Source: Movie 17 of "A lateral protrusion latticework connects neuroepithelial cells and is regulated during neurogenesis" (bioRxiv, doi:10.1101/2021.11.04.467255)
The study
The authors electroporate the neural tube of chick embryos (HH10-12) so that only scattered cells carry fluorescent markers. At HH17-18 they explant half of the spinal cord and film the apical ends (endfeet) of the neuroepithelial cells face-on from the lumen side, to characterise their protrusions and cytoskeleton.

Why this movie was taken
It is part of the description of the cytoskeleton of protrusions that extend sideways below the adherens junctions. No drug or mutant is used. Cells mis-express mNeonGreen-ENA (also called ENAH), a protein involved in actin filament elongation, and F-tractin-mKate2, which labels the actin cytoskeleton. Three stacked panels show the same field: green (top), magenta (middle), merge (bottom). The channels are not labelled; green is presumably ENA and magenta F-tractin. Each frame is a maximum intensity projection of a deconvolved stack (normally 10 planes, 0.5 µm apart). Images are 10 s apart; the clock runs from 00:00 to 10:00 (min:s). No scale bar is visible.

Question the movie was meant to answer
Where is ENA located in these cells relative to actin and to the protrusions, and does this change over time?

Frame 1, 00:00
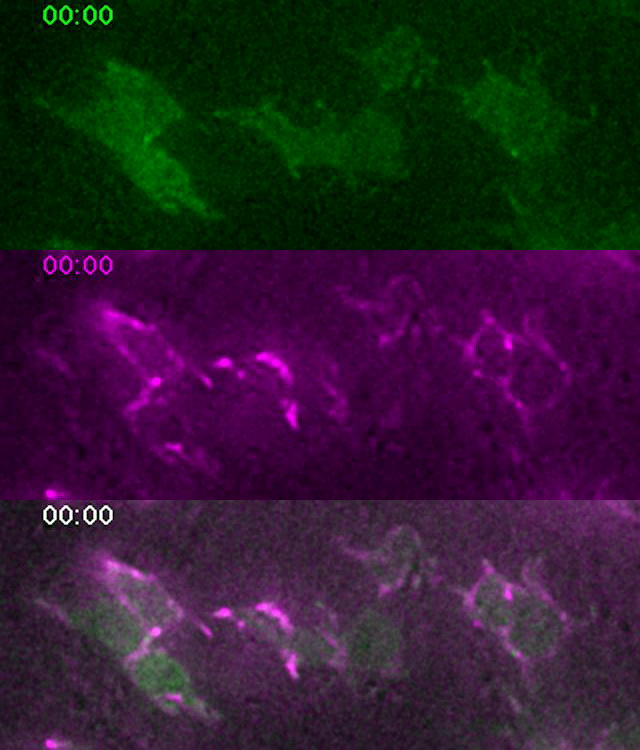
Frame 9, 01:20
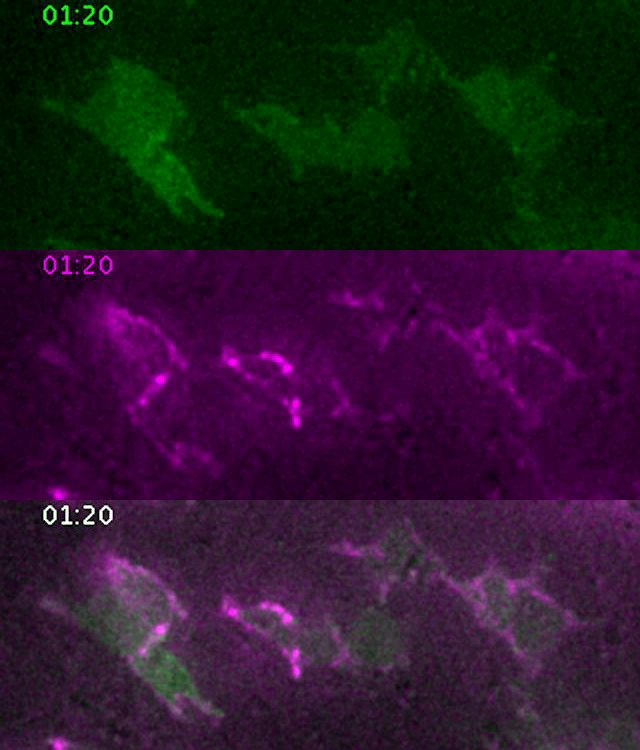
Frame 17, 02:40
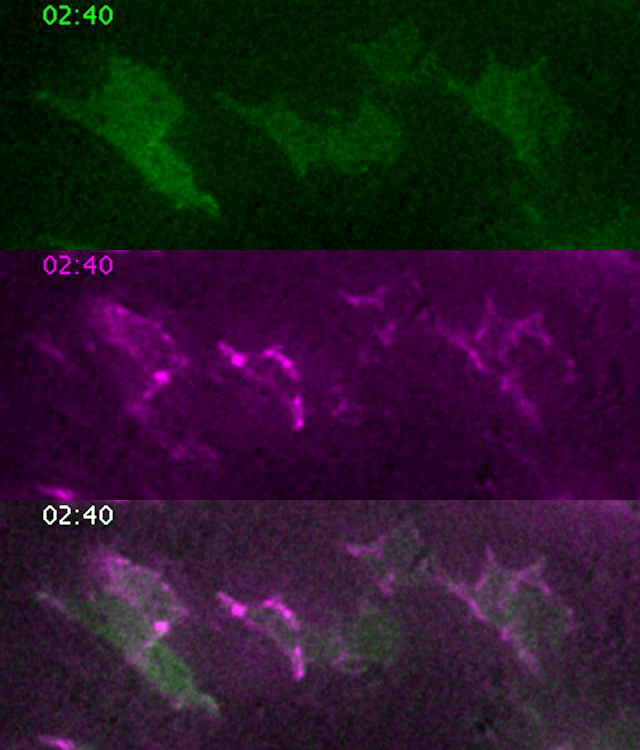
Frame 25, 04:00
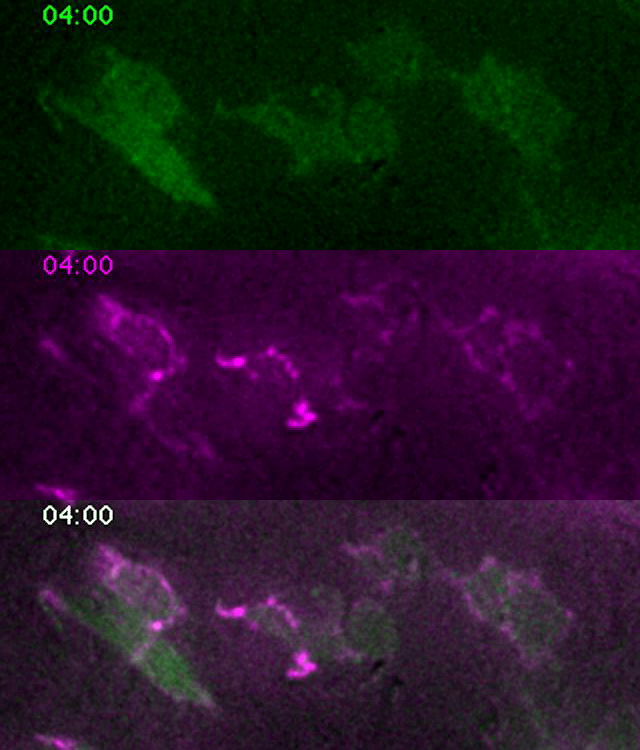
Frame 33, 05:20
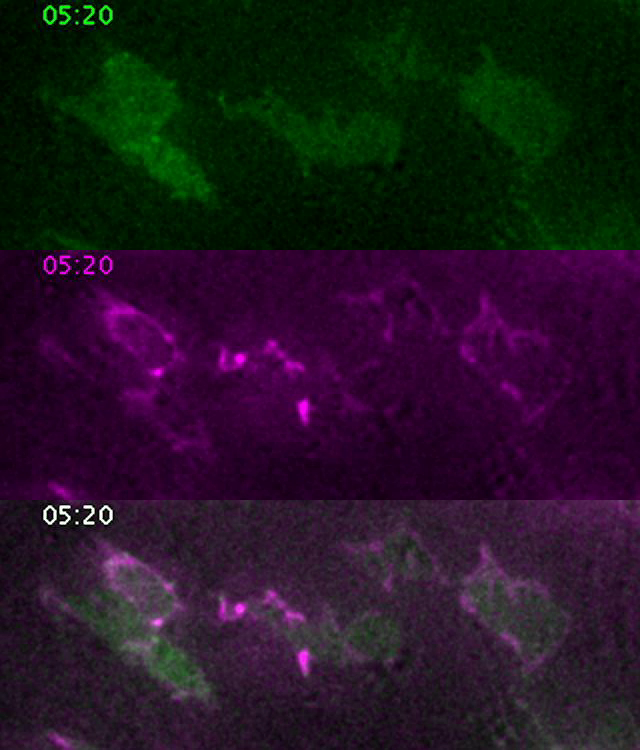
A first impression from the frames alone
One notch repeatedly launches a thin, ENA-marked, actin-poor process. Seen: a thin process is present at 00:00 and withdrawn by 01:20. It regrows from about 03:00, curls at 04:00 and is a stub by 05:20, then regrows from about 06:00 and is gone by 09:50. ENA fills it and forms intermittent tip foci, while F-tractin there is barely above background although the same cell holds the strongest actin structures in the field. The two observed launches are about 3 min apart. Known: Ena/VASP proteins act at barbed ends and filopodial tips. Inference: the notch may be a marked launch site with a refractory interval, making sparsely bundled or F-tractin-poor filaments that buckle for lack of cross-linking. Alternatively it is a membrane tube or retraction fibre in which a folded tip gathers soluble ENA.

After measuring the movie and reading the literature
A lateral protrusion withdraws and regrows in place
A thin finger on an embryonic spinal cord cell withdraws once and regrows from the same spot, then shortens and lengthens again; it contains actin and behaves like the lateral protrusions the paper already describes, so no special launch site is needed.

The question was whether one thin finger on the middle cell reveals a special launch site for an ENA-marked, actin-poor structure. The decisive tests, an ENA-to-volume ratio, a second actin probe and longer films, cannot be run on this movie.

What is seen is narrower than first described. After drift correction, the outer part of the finger is present in three periods: 00:00-01:10, 03:00-05:10 and 06:10-09:40. At its base, however, it disappears only once before the end, around 01:30-02:30; from 02:40 to 09:50 a stub remains. So one finger on one cell shows one full withdrawal and relaunch, then one re-extension from a stub. Its base stays within a few pixels. No refractory interval can be drawn from that.

"Actin-poor" is also too strong. Shaft profiles show F-tractin in all 21 measured frames of the first two periods and about 87% of the third, and no peak when the finger is absent. Allowing for fading, the first two periods are equal and the third about a third lower, so fading does not explain everything. The F-tractin-to-green ratio is well below the brightest protrusions nearby and below most spikes on other cells. Movie 13 shows that membrane-bright lateral protrusions can be faint in F-tractin. A faint actin line meets the base, so the finger may not belong to the endfoot with the brightest actin. Tip foci exceed body speckle in 9 of 44 frames, by at most 14%; recruitment and a folded tip cannot be told apart.

The behaviour is not peculiar to ENA or to this notch. In Movie 6, with a membrane marker only, one process withdraws once and regrows, then dips and recovers. A lenient edge scan finds repeated use at 5 of 6 and 4 of 4 sites in Movie 17 but only 2 of 7 in Movie 6, and has no noise control. Clear repeats were therefore found in 1 of 4 other movies.

The source paper covers most of this. Fig 5C marks this very tip as ENA at a lateral protrusion, Fig 2F follows the Movie 6 protrusion through lengthening, shortening and lengthening, and Fig 3 plots extension and retraction. Intermittent ENA at filopodial tips is known in growth cones. What remains unreported is a count of site re-use, which a single relaunch cannot supply. I judge this an ordinary lateral protrusion or fine filopodium, about 85% likely; cause and mechanism are untested.

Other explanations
1. Marked launch site with a refractory interval, about 4%. For: base returns within a few pixels; most edge sites in Movie 17 are also used more than once. Against: only one true relaunch, so no interval; the notch is not unusual (5 of 6 and 4 of 4 sites re-used by a lenient scan; one site at the left tip of the middle territory is occupied throughout); a geometric corner predicts the same.
2. F-tractin-poor, weakly cross-linked filaments that buckle, about 5%. For: low F-tractin/green; bent at f24-26 and f50-54. Against: F-tractin is present; hooked F-tractin-bright protrusions are seen by eye in Movie 18; filopodia with actin shafts buckle (PMC8960877). Stiffness and fascin untested.
3. Membrane tube or retraction fibre with a folded tip collecting soluble ENA, about 5% as the whole explanation. Re-extension argues against a passive fibre. A folded or bulbous tip could explain foci: in Movie 6 the tip exceeds the shaft in 7 of 8 sampled frames with a membrane marker alone.
4. Drift, focus or display artefact, about 1% for the cycles; focus could alter single frames such as f41 and f43.

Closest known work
Nearest: PMC8995095 (opened), the published version of the source: same movie, ENA at lateral protrusion tips, extension and retraction speeds. Left over: only that one protrusion relaunched at one base, with no statistic. PMC5626553 (opened): mNeonGreen-ENA in Xenopus growth-cone filopodia, accumulating at the base before formation and gained and lost at tips, with filopodia differing in response; differs in cell type and in having a membrane marker. PMC5651867 (opened): multi-cycle filopodial extension with retraction and turns; differs in being myosin X-induced and restarting at the tip adhesion. PMC8960877 (opened): filopodia with actin shafts bend, coil and buckle; no Ena. PMC4381785 and PMC11006392: listings only, not opened.

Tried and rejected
Geodesic length trace: locked on to notch walls when the process was short (17-19 px values meaningless); replaced by thresholded distal and basal signals. Automatic tip trace in Movie 6 failed at 300-440 s; replaced by distal signal, which gave one gap rather than the two I first read from the montage. Movie 6's edge scan scores that left site as one occupation because a stub persists at the contour, a result against my first reading. Edge-site counts have no noise control. Maximum-pixel tip enrichment is speckle-biased, so body windows were used. A period was not fitted.

